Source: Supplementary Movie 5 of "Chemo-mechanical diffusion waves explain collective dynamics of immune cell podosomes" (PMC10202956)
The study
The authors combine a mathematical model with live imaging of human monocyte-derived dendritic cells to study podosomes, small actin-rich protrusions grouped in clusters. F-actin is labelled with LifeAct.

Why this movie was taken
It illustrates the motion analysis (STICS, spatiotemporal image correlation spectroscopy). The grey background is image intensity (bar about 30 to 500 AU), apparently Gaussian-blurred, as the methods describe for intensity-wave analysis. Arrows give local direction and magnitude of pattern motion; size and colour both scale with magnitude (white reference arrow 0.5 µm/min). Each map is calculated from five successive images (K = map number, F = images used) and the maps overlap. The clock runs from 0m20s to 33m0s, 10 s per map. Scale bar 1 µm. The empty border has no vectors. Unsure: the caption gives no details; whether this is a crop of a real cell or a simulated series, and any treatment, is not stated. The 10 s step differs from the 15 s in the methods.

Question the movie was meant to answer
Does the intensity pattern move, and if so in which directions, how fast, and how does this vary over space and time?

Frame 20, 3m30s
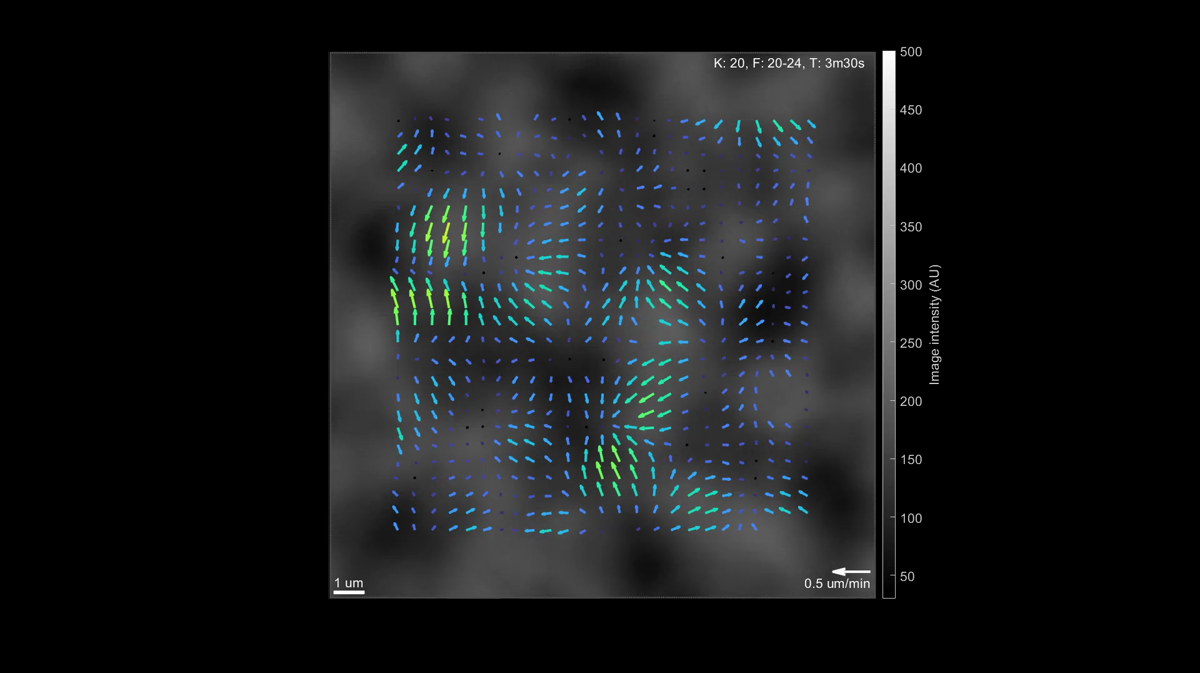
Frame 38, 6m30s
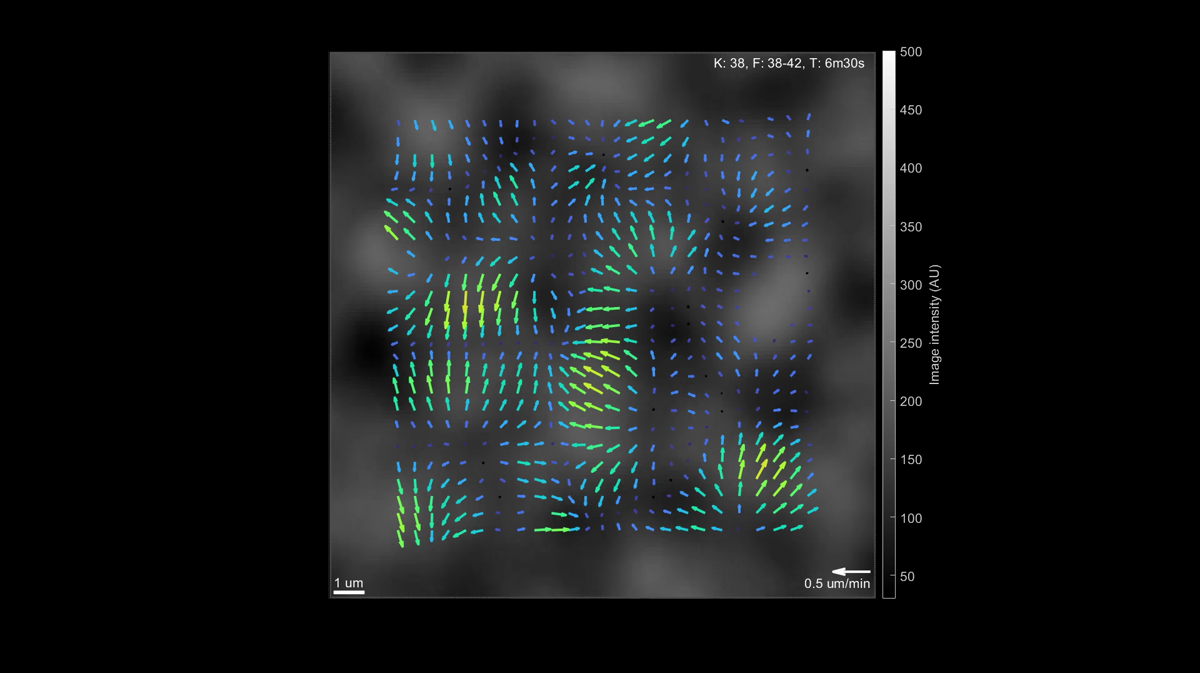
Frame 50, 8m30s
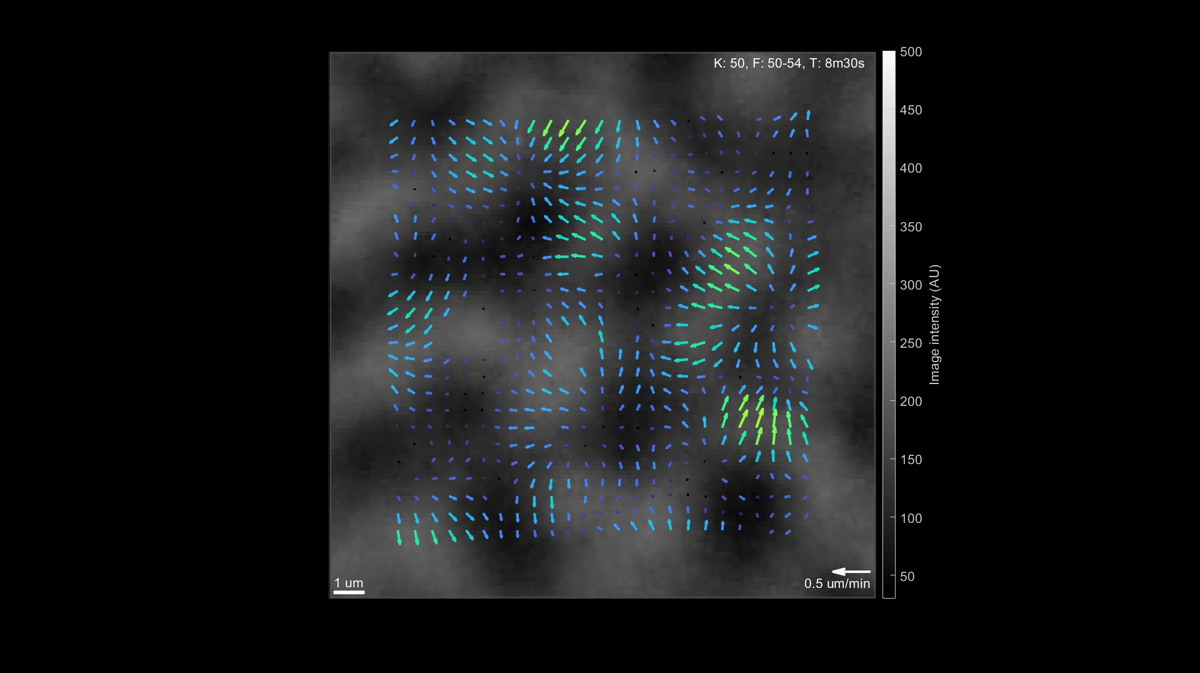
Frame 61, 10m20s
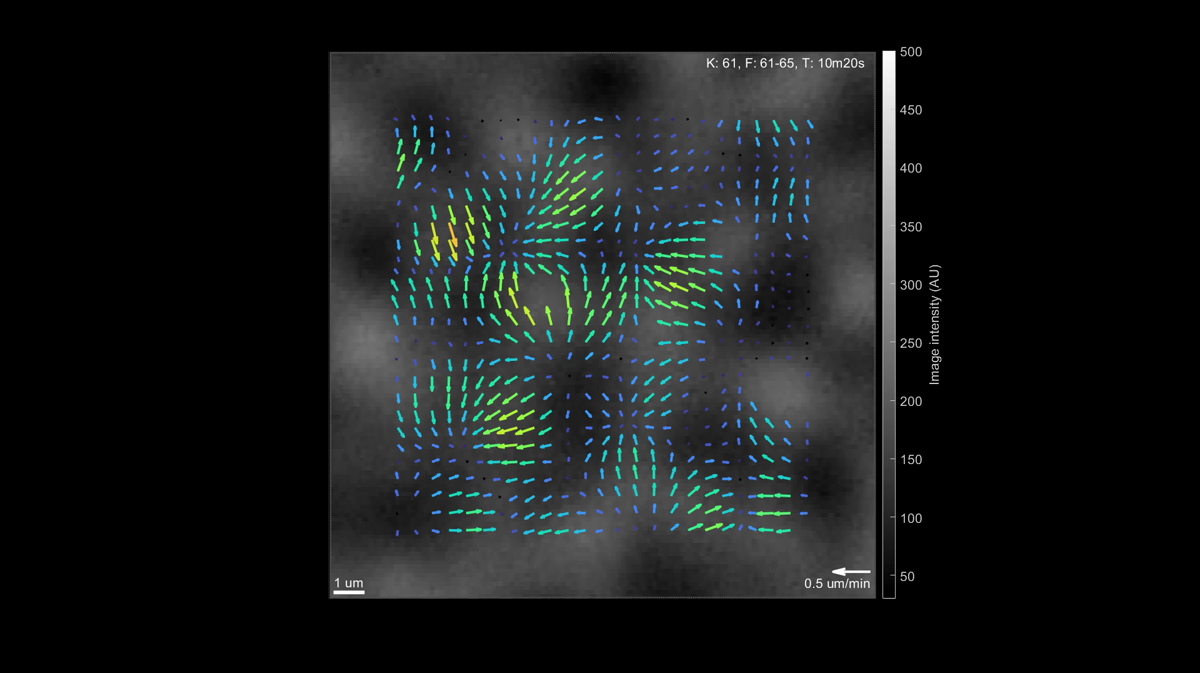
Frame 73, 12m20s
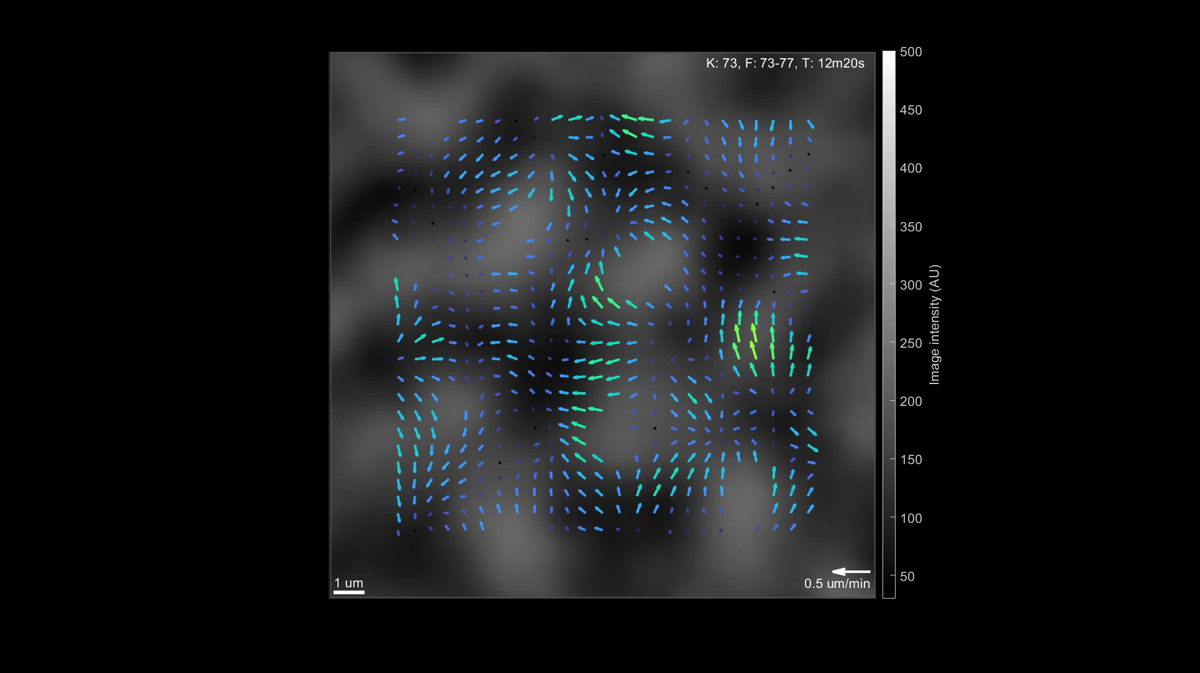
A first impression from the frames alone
Fine grain revives field-wide about every 17 maps, a clock different from the coarse oscillation. Frames: pixel-scale grain is conspicuous at frames 12 and 29, visible near 45-51 and 62, and faint near 79, 96, 113 and 129. Frames 1, 20, 34, 68 and 73 look smooth. The spacing is roughly 2.8 min, against about 3.7 min for the coarse contrast cycle. The notes mention a faster flicker but not its regularity. Inference: this resembles a dispersion relation, in which short wavelengths oscillate faster and are damped while long ones grow. That spatially uncorrelated grain revives everywhere at once implies all fine modes kept a common starting phase. This gives a direct readout of how period depends on length scale in the model.

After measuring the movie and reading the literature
Fine grain flips sign while fading; coarse blobs grow
In one computer simulation of a podosome cluster, leftover pixel-sized randomness flips sign in step across the field with a 5.8-minute cycle and fades, while blobs about 3.5 to 10 micrometres wide oscillate more slowly and grow, broadly as the paper's own equations predict once solved for growth at each length scale.

Limits first: this is one simulation run. No second continuum random-wave run exists to repeat it, I could not rerun the model, and nothing here was tested in cells. Supplementary Movie 5 is simulated and a crop of Movie 3's random-wave disc.

The grain is real. In 3 of 3 arrow-free strips its contrast rises and falls together every 17-18 frames, fading from 1.90 to 0.63 by frame 168. The reader's timing was good, but each revival is the negative of the one before (-0.88, then +0.85). So the grain has a 5.8 min period and 2.9 min is the half-cycle; the quoted coarse 3.7 min is also a half-cycle. Compression cannot do this: Movie 3, encoded separately in another colour map, shows the same flips.

I then ran the reader's proposed check on Movie 3. Below about 2 um all wavelengths share nearly one period, 5.8-6.1 min, and decay. Disc eigenmodes, which avoid window leakage, show growth in 6 of 6 bands from 3.7 to 10 um, with 133 of 147 modes stronger late than early, and a crossing near 3.2 um; the period climbs to 8.9 min. The disc average shows no growing oscillation. Against a clean story: modes above 10 um have mixed signs, and just below 3.3 um only the band fits, not mode counts (74 of 152 stronger late), show decay. A synthetic one-period field gives a flat result in the Fourier pipeline.

The source supplies the likely cause without drawing it out. Its Eq. S11, solved for growth at real wavenumber, fits the Fourier bands with D = 0.0199 um2/s and omega_p = 0.0107 /s, against stated values of about 0.02 and 0.01. These are the best point of a broad valley, and the fit overstates peak growth. Inferred reading: at short range actin evens out within a cycle, so each point acts as an isolated, weakly damped podosome; beyond about 3 um late actin slows and amplifies the oscillation. The common phase is inherited from uniform actin and random starting heights.

The paper plots wavenumber against frequency and period against podosome spacing, calls its waves damped, and credits early disorder to entrainment time. I found no growth rate by wavelength. Fitted timescales differ from Table 2, whose values give only damped modes in my solution; the table may not fully describe this run.

This is a known kind of dispersion curve, newly read from this model. The grain is arbitrary starting noise at 0.14 um, far below podosome spacing (1.5 um).

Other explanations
1. Video key-frames or compression (<1%). For: high-frequency texture. Against: same grain in the separately encoded Movie 3; inverts and returns at +0.85; 0.14 um pitch.
2. Display scaling or STICS preprocessing (about 2%). Against: Movie 3 has another colour map and no STICS and shows the same rhythm.
3. Ongoing random noise (about 1%). Against: the pattern is remembered for many cycles and fades; Supp Fig. 6C shows noise giving persistent speckle.
4. Mesh mode or solver damping (about 4%). For: grain is at pixel scale, and measured damping below 0.6 um (-0.076, -0.082/min) exceeds S11's plateau of about -0.058. Against: the period joins smoothly to resolved wavelengths. May contribute to the finest bands; no mesh test possible.
5. Nonlinear entrainment of neighbours, the authors' wording (about 5% as main cause). Against: fine modes keep their own 5.84 min period while fading and do not lock to the slower coarse modes.

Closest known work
Nearest: PMC10202956 (source, passages opened): same equations, S11, period against spacing. PMC9884266, Villar-Sepulveda and Champneys 2023 (passages opened): general theory of wave (finite-wavenumber Hopf) instability; three components are the minimum, and when some components do not diffuse, some eigenvalues tend to those of a subsystem. Same kind of dispersion curve, not podosomes.
PMC5062568, 2016 (passages opened): experimental traveling F-actin waves in dendritic-cell podosome clusters; no length-scale-dependent period in the passages read.
PMC3882759 (abstract only): oscillatory Turing instability on networks, ecological model.
Left as new: reading growth rate and period per wavelength from this published simulation, which places its random waves in a finite band of growing modes. Two podosome-model searches returned no such analysis.

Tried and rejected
Key-frames or compression: rejected. 2.8 and 3.7 min as true periods: rejected, both are half-cycles. Top border strip: dropped, contained arrows. AR/DMD-style fits were noise-biased in fine bands, replaced by denoised damped-cosine fits. First synthetic control had too little fine power and failed in short bands; with more fine power it passed for period and short-wave growth, not for long-wave growth, so disc eigenmodes were added. Table 2 parameters in S11: poor match; tau_m fixed at 35 s: cost 7.7 against 3.6. Movie 2 as replicate: node period 85 frames, about 14 min on its printed clock, does not match the roughly 400 s of Fig. 4; unresolved, so not used for numbers.

